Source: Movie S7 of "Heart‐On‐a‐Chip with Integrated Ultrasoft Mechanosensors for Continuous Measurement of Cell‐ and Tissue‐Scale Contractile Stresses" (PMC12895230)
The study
The authors mix heart cells from 2-day-old Sprague-Dawley rats, mainly cardiomyocytes with some remaining non-cardiomyocytes, into a fibrin/Geltrex hydrogel and seed it in a silicone (PDMS) chip, where it forms a strip of tissue between two flexible pillars. They measure forces and stresses in the tissue at two scales and vary the fibrin concentration.

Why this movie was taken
It is part of the calcium-handling tests, filmed at day 14 of culture; companion movies were filmed at day 7. The tissue is F5 (5 mg/ml fibrinogen), with no drug stated. It is loaded with Fluo-4 AM (green, brighter when calcium inside cells rises). Single panel, wide-field fluorescence on an inverted microscope. The methods give 50 frames per second for calcium recordings; no clock is printed and the playback speed of this file is not stated. Scale bar 250 µm.

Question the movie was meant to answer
What does the calcium signal in the tissue do over time at this culture age, and does it differ between regions?

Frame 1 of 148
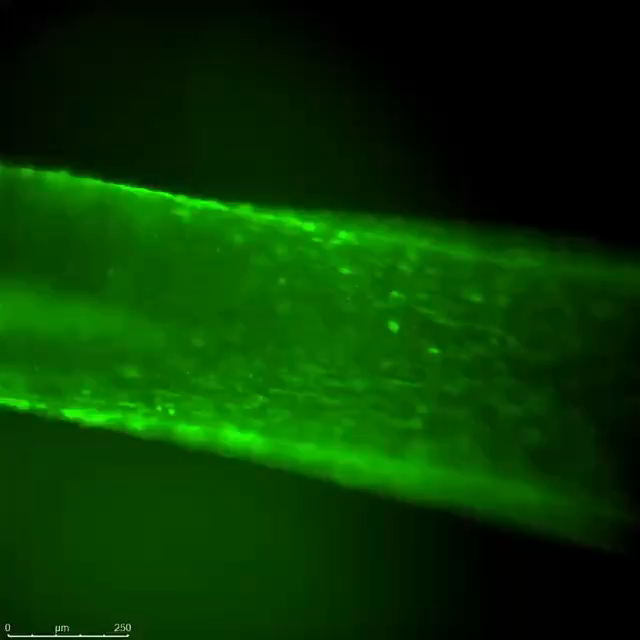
This is a strip of engineered heart muscle. Neonatal rat cardiomyocytes, with some remaining non-cardiomyocytes, have spent 14 days compacting a fibrin/Geltrex gel into a band roughly half a millimetre wide, held under tension between two flexible pillars outside this view. In cardiac muscle generally, an action potential opens L-type calcium channels, the entering calcium releases more from the sarcoplasmic reticulum, and myofilaments shorten. SERCA and the sodium-calcium exchanger then clear the calcium and the cells relax. Gap junctions pass the excitation on, so a well-coupled strip should flash almost as one. Fluo-4 reports that cycle here, and the test is whether distant regions rise and fall together.

The cells have organised along the strip: thin, elongated profiles run parallel to its long axis, especially near one margin, as expected for cells aligning with uniaxial tension. Fluo-4 is strongest along both margins, probably because cells are denser or better loaded there, and a few compact, rounded cells outshine their neighbours, perhaps non-cardiomyocytes or stressed cells holding high calcium. The diffuse interior signal includes out-of-focus tissue, so brightness differences between regions do not measure calcium differences. The interior is fairly dim, which would fit rest between beats, but only later frames can establish this baseline.

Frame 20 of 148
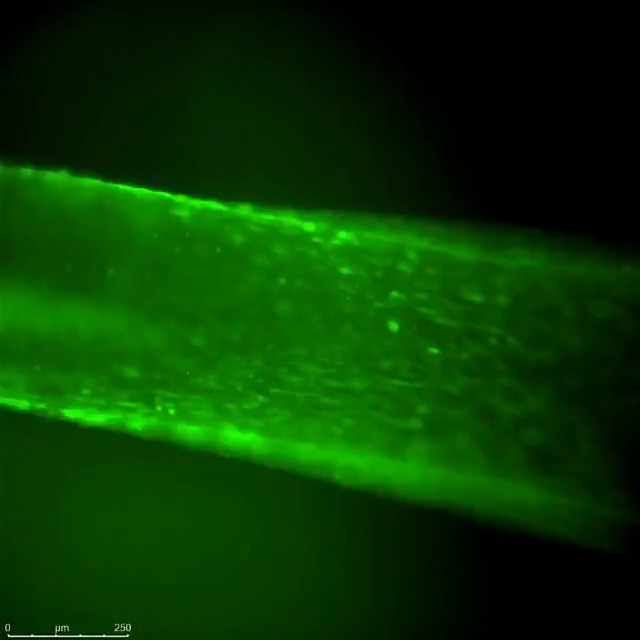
One small part of the strip is beating. At the dim end, a stretch of one margin about 200 µm long and running out of view starts slightly bright and fades over the first dozen frames, probably the tail of a beat that began before recording. Fluo-4 there then jumps within about two frames, peaks near frame 18 and mostly decays by frame 21. The core of the stretch gains roughly 10%. That fast rise and slower fall is the shape of a cardiac calcium transient: calcium entry and sarcoplasmic reticulum release are quick, while removal by SERCA and the sodium-calcium exchanger takes longer.

The rest of the strip does not follow. The other margin, the interior and the brighter length of the same margin show no matching rise, and the bright rounded cells stay steady, so they were not caught mid-transient. Excitation therefore seems to stay in a local group of coupled cells. No twitch accompanies it: cells beside the active stretch hold position to within a micrometre. Out-of-focus tissue moving at the edge of view could mimic a brightening, but no paired dimming appears beside it.

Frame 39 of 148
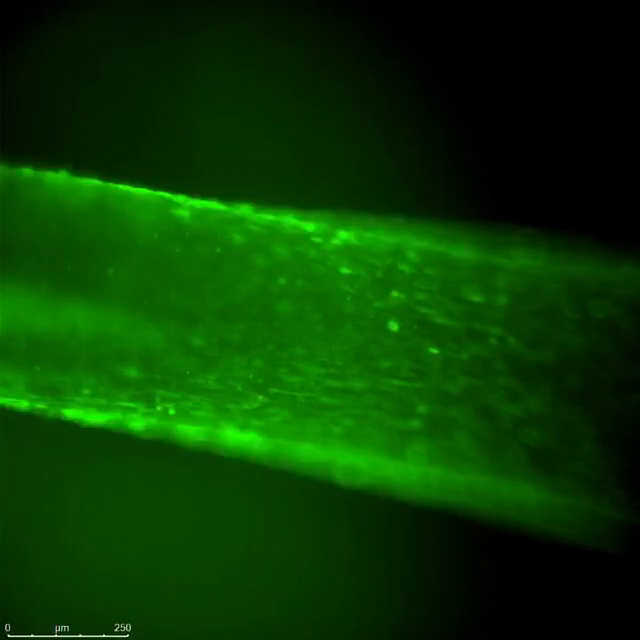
The active stretch of margin fires again, rising at frame 37 and peaking at frame 38, about 20 frames after its previous peak. It again gives the quick rise and slower fall of a calcium transient, and again the neighbouring margin and interior do not join in.

A separate event appears in the mid-interior. At frame 31, slender aligned cells about 60 µm long light up for a single frame by roughly 10%. In the next two frames a small compact cell about 50 µm away brightens and fades. The order suggests calcium release or excitation passing from the slender cells to a neighbour, though one pair cannot exclude coincidence, and the video refreshes its detail at frame 31. The event falls between margin beats, so the two sites seem to run on separate triggers.

The whole strip also creeps brighter, by about 3% so far, but the cell-free medium on one side brightens proportionally much more. That points to changing background glow, not to calcium rising in every cell. Aligned cells keep their places, so there is still no visible shortening.

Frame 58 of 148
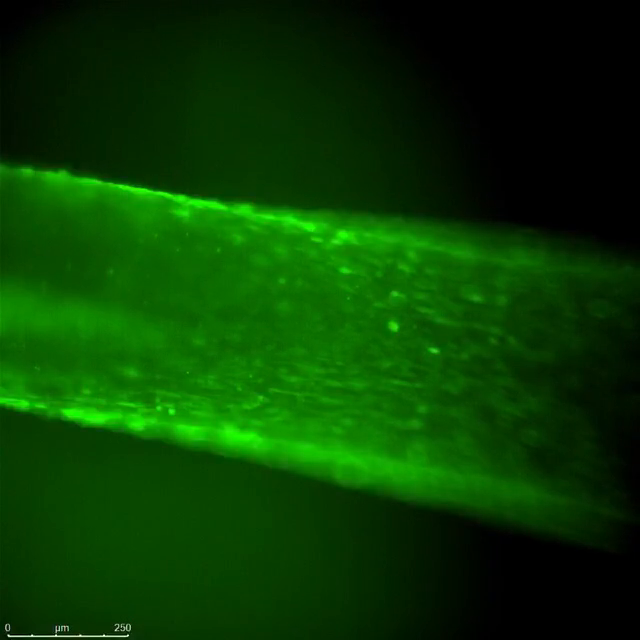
The margin stretch keeps its own beat: it decays from its last transient, then peaks again at frame 51, 13 frames later. The rise and fall look like the earlier ones, so the same group is probably refilling its stores and firing from a repeated local trigger. The rest of the strip stays out of step. The likeliest reasons are weak gap-junction coupling, a gap filled by non-cardiomyocytes, or neighbours that are not excitable. In neonatal rat monolayers, silicone substrates gave more separate activation sites along with lower connexin-43 message [PMC4452796], but nothing here measures coupling.

In the interior, the slender cells that flashed before brighten again at frame 43, more faintly and for one frame. The small compact neighbour does not follow this time, which fits a weak, unreliable link between them. Most of the interior and the other margin remain quiet, and the aligned cells do not shorten visibly. Because Fluo-4 is not ratiometric, the quiet cells' resting calcium could be normal or raised.

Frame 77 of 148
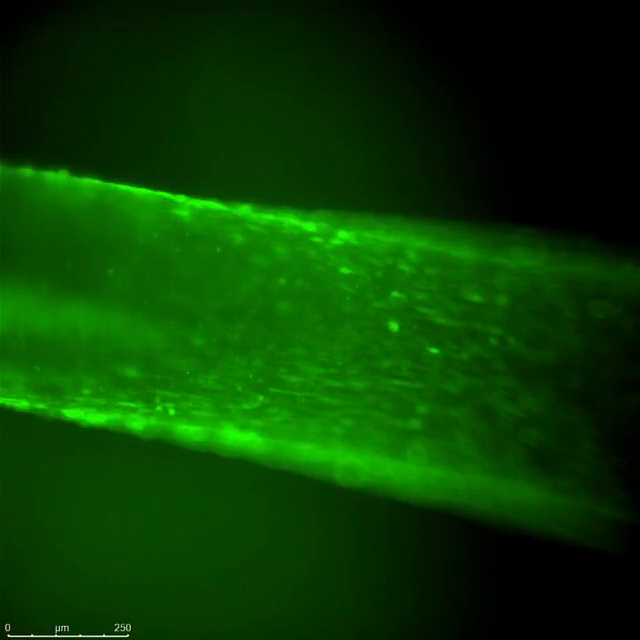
The active margin stretch now fires fairly regularly, with peaks at frames 63 and 77, after intervals of 12 and 14 frames. The changes at this dim end build within a frame or two and decay over about five, as a transient does, and recur in the same place. Repetition at similar spacing suggests a local pacemaker, or a wave arriving repeatedly from tissue outside the view, where the signal grows stronger toward the edge. The beat still does not spread into the brighter length of the strip.

In the mid-interior, the small compact cell brightens over frames 74 to 76 without the slender cells flashing first. It can therefore release calcium on its own and does not depend on that neighbour. Its timing, just before a margin peak, looks like coincidence given the earlier mismatch.

If the file keeps every frame at 50 per second, 12 frames would mean about four beats per second and a half-decay near 0.05 s. That is quick for neonatal rat cardiomyocytes, so the frames may be further apart and the true rate slower.

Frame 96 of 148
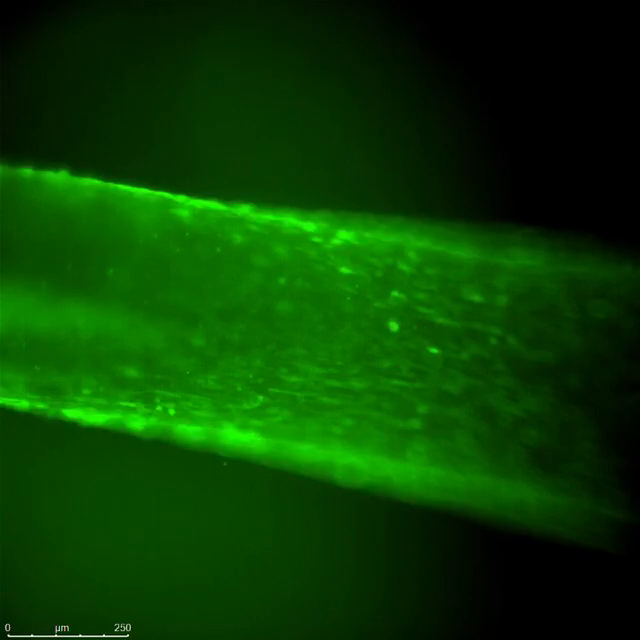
Only the margin stretch is visibly active now. It peaks at frame 89, 12 frames after its last beat, with the same fast rise and decay, so its rhythm has settled near one beat every 12 to 14 frames. The interior cells that flashed earlier show no clear event, which underlines how sporadic they are beside the regular margin.

The other margin and most of the interior still do not respond. If an electrical impulse were crossing the strip, cells along its whole length should rise within a frame or so of each other, so conduction probably fails near the border of the active stretch. Few active cells driving many resting ones can also fail, because the current is drained into the larger mass. Aligned cells keep their spacing, as expected if too few cells contract to move the strip.

The slow brightening continues and remains proportionally much stronger in the cell-free medium on one side, so it does not report recovery from a tissue-wide beat or a rising calcium load.

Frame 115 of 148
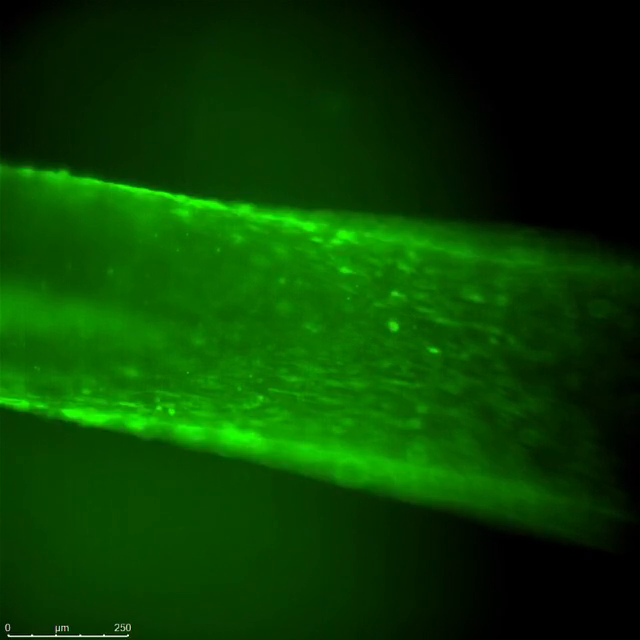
Margin and interior are both active, each on its own schedule. The margin stretch peaks at frame 98, only nine frames after its previous beat, then at frame 110 after its usual 12. The early beat could be a second trigger or an irregular local pacemaker.

In the mid-interior, a small point brightens at frame 103, the slender aligned cells light up along their length at frame 104, and the compact neighbour follows at frames 105 and 106. This repeats the order of the first interior event, so spread between these cells is now more convincing. The front covers about 70 µm in two frames, at most a few millimetres per second even at 50 frames per second. Electrical impulses in well-coupled cardiac tissue generally travel tens of centimetres per second, so a slow calcium wave or much delayed coupling fits better.

At frame 113 another interior cell, about 30 µm long, brightens abruptly by roughly a quarter and stays high to the end of the interval. Its sudden onset in a fixed, cell-shaped outline marks a real calcium rise. Neighbouring cells do not follow it, and no twitch is visible.

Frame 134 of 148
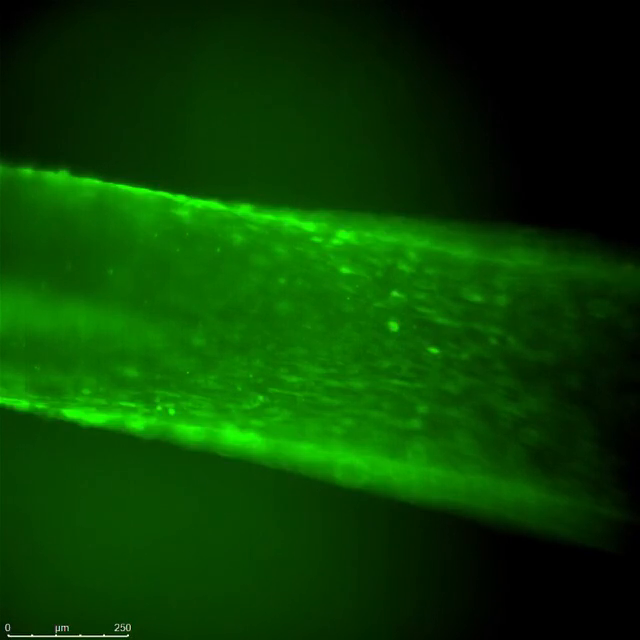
The interior cell completes one calcium transient and fires a second. Fluo-4 falls from its plateau over frames 116 to 120, jumps back to the same height near frame 127, then decays by the end of the interval. The outline and position stay the same, so this is one cell releasing and clearing calcium. Each plateau lasts about five frames, longer than the sharp peaks in the margin, as in slow release or a poorly clearing cell. It could also be a non-cardiomyocyte signalling through its internal stores. The small compact cell also brightens at frame 132, while most neighbours stay quiet.

The margin stretch keeps time independently, peaking at frames 122 and 134, 12 frames apart. The interior onsets do not coincide with those beats, so the two sites are not driven together. The aligned cells hold their spacing.

Outside the tissue, a speck sharpens, then widens into a fading ring while drifting. That is a loose particle or detached cell crossing the focal plane, unlike the fixed cell in the strip, and so not a calcium flash.

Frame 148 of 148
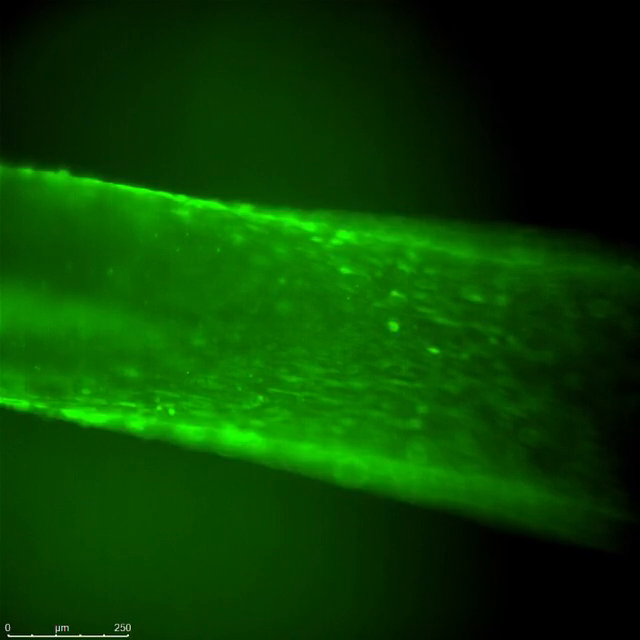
The recording ends with the margin stretch beating once more. Fluo-4 there peaks at frames 146 and 147, 12 frames after the last beat, and is falling in the final frame. The change at this dim end is therefore another transient in a series of eleven peaks, most of them 12 to 14 frames apart. The interior cell that fired twice finishes its decay and stays low, and no new interior event is clear. The bright rounded cells remain steady and the aligned cells do not shorten visibly.

On the movie's question, the regions differ in dynamics as well as in steady brightness. One short stretch of margin cycles regularly, a few interior cells release calcium sporadically, and most of the strip shows no visible transient. Those sites do not share timing, so this part of the tissue is not acting as one coupled muscle. At 50 frames per second with none dropped the whole movie would last about 3 s and the margin would beat about four times per second, but the clock is unconfirmed. Electrical pacing would show whether the quiet cells are unexcitable or simply not reached.

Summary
This strip of neonatal rat heart muscle has compacted between two pillars, with many elongated cells aligned along its length. In a well-coupled strip, an action potential admits calcium, triggers sarcoplasmic reticulum release, spreads through gap junctions and shortens the cells together. Here that cycle is fragmentary. At the dim end, about 200 µm of one margin, reaching the edge of view, gives repeated Fluo-4 transients with a fast rise and slower fall. It fades at the start, then peaks eleven times between frames 18 and 146, mostly every 12 to 14 frames. A few mid-interior cells also fire sporadically. Slender cells flash at frames 31, 43 and 104. A compact neighbour follows at frames 32 and 105, and fires alone near frames 75 and 132. Another cell jumps by about a quarter at frame 113 and again near frame 127. Most of the strip shows no transient, and no twitch is visible. A slow brightening is proportionally strongest in cell-free medium, so it is probably background glow. The ring outside the tissue after frame 122 is a drifting particle.

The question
The movie answers this for the visible segment: calcium activity differs sharply between regions at day 14. One margin stretch cycles regularly, a few interior cells fire on unrelated schedules, and the other margin and most interior cells stay quiet, with no response to the margin beat above about 1%. By contrast, the day-7 F5 companion movie shows transients in both margins and the interior within about a frame of each other, with visible movement. That is one recording at each age, so it does not establish a decline with age. Steady brightness cannot rank resting calcium, and the unconfirmed frame rate leaves beat rates uncertain: 12 frames would be about 0.24 s at 50 per second.

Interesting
1. The margin beats without recruiting the adjoining tissue. Poor coupling, intervening non-cardiomyocytes, unexcitable neighbours or too few driving cells could each block spread. Confidence in local activity is high, but in its cause low. Pacing, voltage mapping and connexin-43 staining would separate these.

2. In the interior, calcium twice passes from slender cells to the compact neighbour one frame later, while once the neighbour stays silent. The spread is far slower than normal cardiac conduction, suggesting a calcium wave or delayed coupling. Confidence is moderate because only two sequences were seen. Faster confocal imaging, ryanodine receptor block and gap-junction block would test it.

3. A few rounded cells stay bright while others flash. They could be non-cardiomyocytes, injured cells holding high calcium, or cells that took up more dye. Confidence in their steadiness is high, but in the cause low. Troponin and vimentin staining, a viability dye and a ratiometric indicator would distinguish these.

